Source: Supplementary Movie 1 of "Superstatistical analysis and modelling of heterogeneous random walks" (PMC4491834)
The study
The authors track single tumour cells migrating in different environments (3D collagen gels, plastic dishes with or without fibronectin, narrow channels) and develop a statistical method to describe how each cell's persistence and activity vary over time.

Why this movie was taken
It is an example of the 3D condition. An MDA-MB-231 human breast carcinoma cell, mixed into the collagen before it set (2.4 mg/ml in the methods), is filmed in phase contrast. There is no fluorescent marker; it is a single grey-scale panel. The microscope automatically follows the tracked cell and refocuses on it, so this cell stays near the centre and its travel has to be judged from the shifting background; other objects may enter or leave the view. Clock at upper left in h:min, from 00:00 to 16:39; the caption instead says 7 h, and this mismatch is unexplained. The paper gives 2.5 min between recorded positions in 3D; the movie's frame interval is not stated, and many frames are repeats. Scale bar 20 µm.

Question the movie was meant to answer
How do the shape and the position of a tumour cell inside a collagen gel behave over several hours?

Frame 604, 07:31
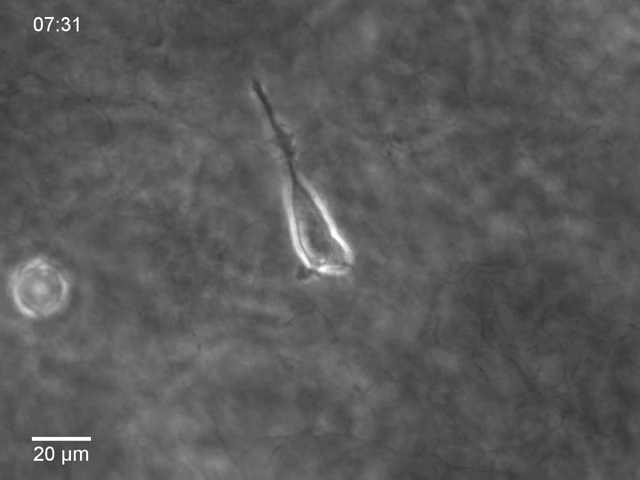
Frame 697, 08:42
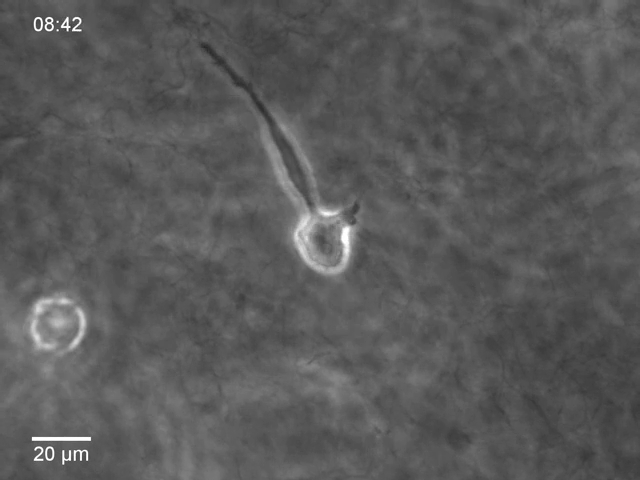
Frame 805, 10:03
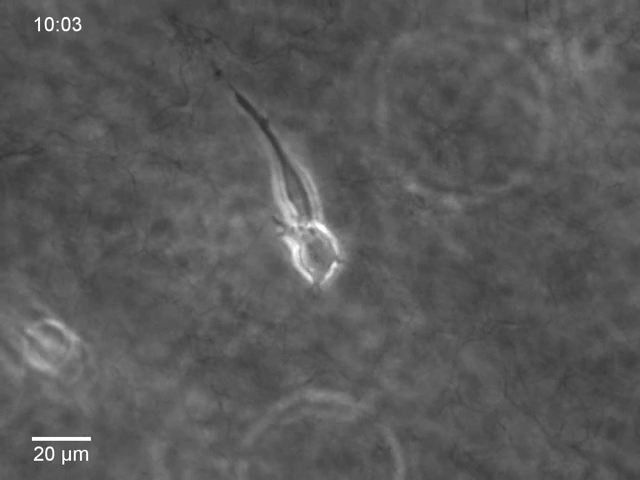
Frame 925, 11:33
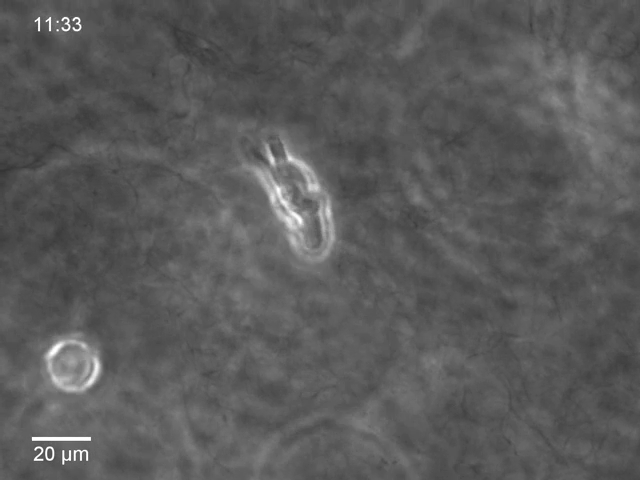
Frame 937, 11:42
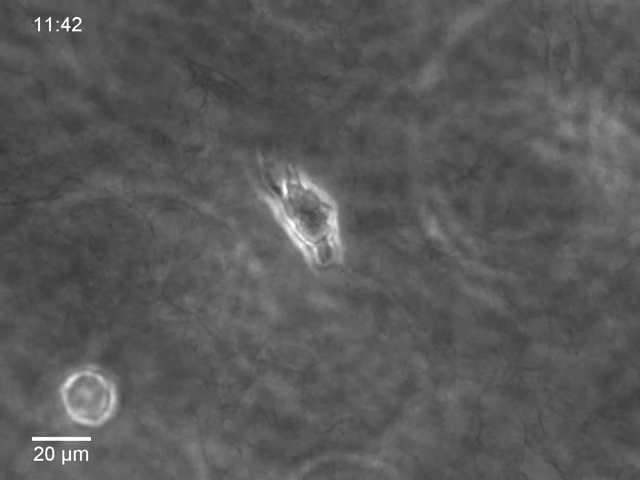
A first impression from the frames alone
The cell reverses polarity and goes back over its own path. Seen in the frames: the front stalk is withdrawn after 06:10, the former rear grows a long process by 07:31, and the body returns close to its outbound line, so large travel ends as small net displacement. Inference: a pre-opened channel or aligned collagen makes the way back the easiest path; anisotropic gel would give the same result. For a random-walk analysis, a retraced step is a negative turning correlation set by the environment's history, and it could look like a change in the cell's own persistence.

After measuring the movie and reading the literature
Gel cell reverses and returns along its line
One breast cancer cell in a collagen gel crawled about 75 µm, pulled in its front, grew a long arm from its former rear and came most of the way back along nearly the same line seen from above; for more than half of that return the microscope was focused on a different layer of gel, so reuse of its own tunnel is not shown.

The tests this claim most needs could not be run. The published tracks are not available here to compare revisiting with simulated walks, collagen around the path was not imaged, and there is no true depth coordinate. The cause is therefore untested, and all that follows concerns one cell and one reversal.

The movement itself is real. After stage motion is removed, the cell body travels 76 µm net in 6.2 h, then 57 µm back by 12.2 h, ending 22 µm from its start after a 222 µm path. From above, the return lies a median 1.3 µm from the outbound track. Matching distant frames directly gives the same shifts to about 1 µm from 3.9 h onward; earlier positions depend on summed shifts. The lower stalk is withdrawn after 06:10, the former rear becomes a long process by 07:31, and the body follows. The last 20 µm merges with rounding for division.

The proposed cause, a pre-opened channel or aligned collagen, is unresolved. At the same lateral position, gel texture matches the outbound texture only for about the first 25 µm of return. It then fades to near zero, while control pairs in the later plane mostly still match, less so at 8 h gaps. The microscope had refocused on another section, probably because the cell changed depth, although an autofocus offset could contribute. The new process leaves the old track and ends 15-22 µm away. Both daughters set off elsewhere. The two legs share a straight line but not their small bends, and extending the early return predicts the later return as well as the old path does.

One measurement went against my first reading. If the cell merely reversed on its long axis as measured at the turn, the return should lie on that axis. It lies 6 µm away on median and is always closer to the outbound path. The axis estimate is poor, but this leaves room for guidance by fibres or a trail. Fibre orientation near the path was inconclusive. I still favour a plain reversal of a nearly straight run, at about 0.45, with aligned collagen at 0.3 and a self-made trail at 0.15.

For the random-walk analysis, one turn followed by a persistent run changes few step pairs, so it need not mimic a lasting fall in persistence (inference).

The paper already names withdrawal and turning in collagen and retracing on plastic, and Fig. 1c shows a track doubling back in projection at different depths. Footprint memory is known on patterned surfaces; retracing in collagen was reported as rare. What remains new is this single measured case. Movie 2, the only other 3D movie, shows none.

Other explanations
1. Pre-existing aligned collagen or local anisotropy guides both legs. About 0.3. For: common line despite a cell axis that differs. Against: daughters leave on other headings. Fibre test inconclusive: coherence near the path 0.06-0.25 against 0.07-0.17 far away; it is usually slightly higher near, but the near angle wanders 116-172 degrees and cell fringes contaminate it.
2. Channel or adhesive trail made by the cell. About 0.15. For: return stays 1.3 µm from the path, closer than to the cell axis, and the first 25 µm is in the same section. Against: no visible tunnel, diverging process, different section later, unshared wiggles, and daughter tips 34 and 68 µm from the path. Daughters may be at another depth, so that point is weak.
3. Stage, registration or drift artefact. Below 0.03.
4. Pre-mitotic withdrawal drives the whole return. About 0.05: fits the last 20 µm only; reversal starts nearly 6 h before rounding.

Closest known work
Nearest: PMC4491834 (source, opened). Same cells and gel; withdrawal and turning in collagen and retracing on plastic are named, and Fig. 1c shows a doubled-back projection. Left as new: only the measured description of this one reversal.
PMC4589685 (opened at passages): cancer cells in 3D collagen over 16 h rarely retrace the void tracks they leave. Same setting, opposite tendency; our case does not overturn it, since track depth is not shown to be the same.
PMC8257581 (opened at passages): cells on 1D and 2D patterns leave footprints, reverse at the edge of visited ground and retrieve their path. Similar behaviour, but memory was tested there with conditioned substrates, not in gel.
PMC8956187 (opened at passages): single HT-1080 cells align collagen and reinforce their persistence; a route to self-made guidance. No retracing passage in the parts read.
PMC10729874, PMC9110550: abstracts only, tumour cells in collagen microtracks.

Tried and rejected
Own-axis claim from my first draft: tested and not supported, so narrowed to reversal along the same straight line. Fibre alignment by structure tensor: inconclusive. Whole-cell centroid: pulled by the process, replaced by soma. Neighbour ring radius as depth gauge: unreliable. Mask end points: noisy. First depth test gave no output, rerun with fewer frames. Tracks drawn in Movies 3 and 4 were extracted as pixels, but crowding prevented a revisit statistic. A remembered paper on 3D back-and-forth migration was not found, so not cited.

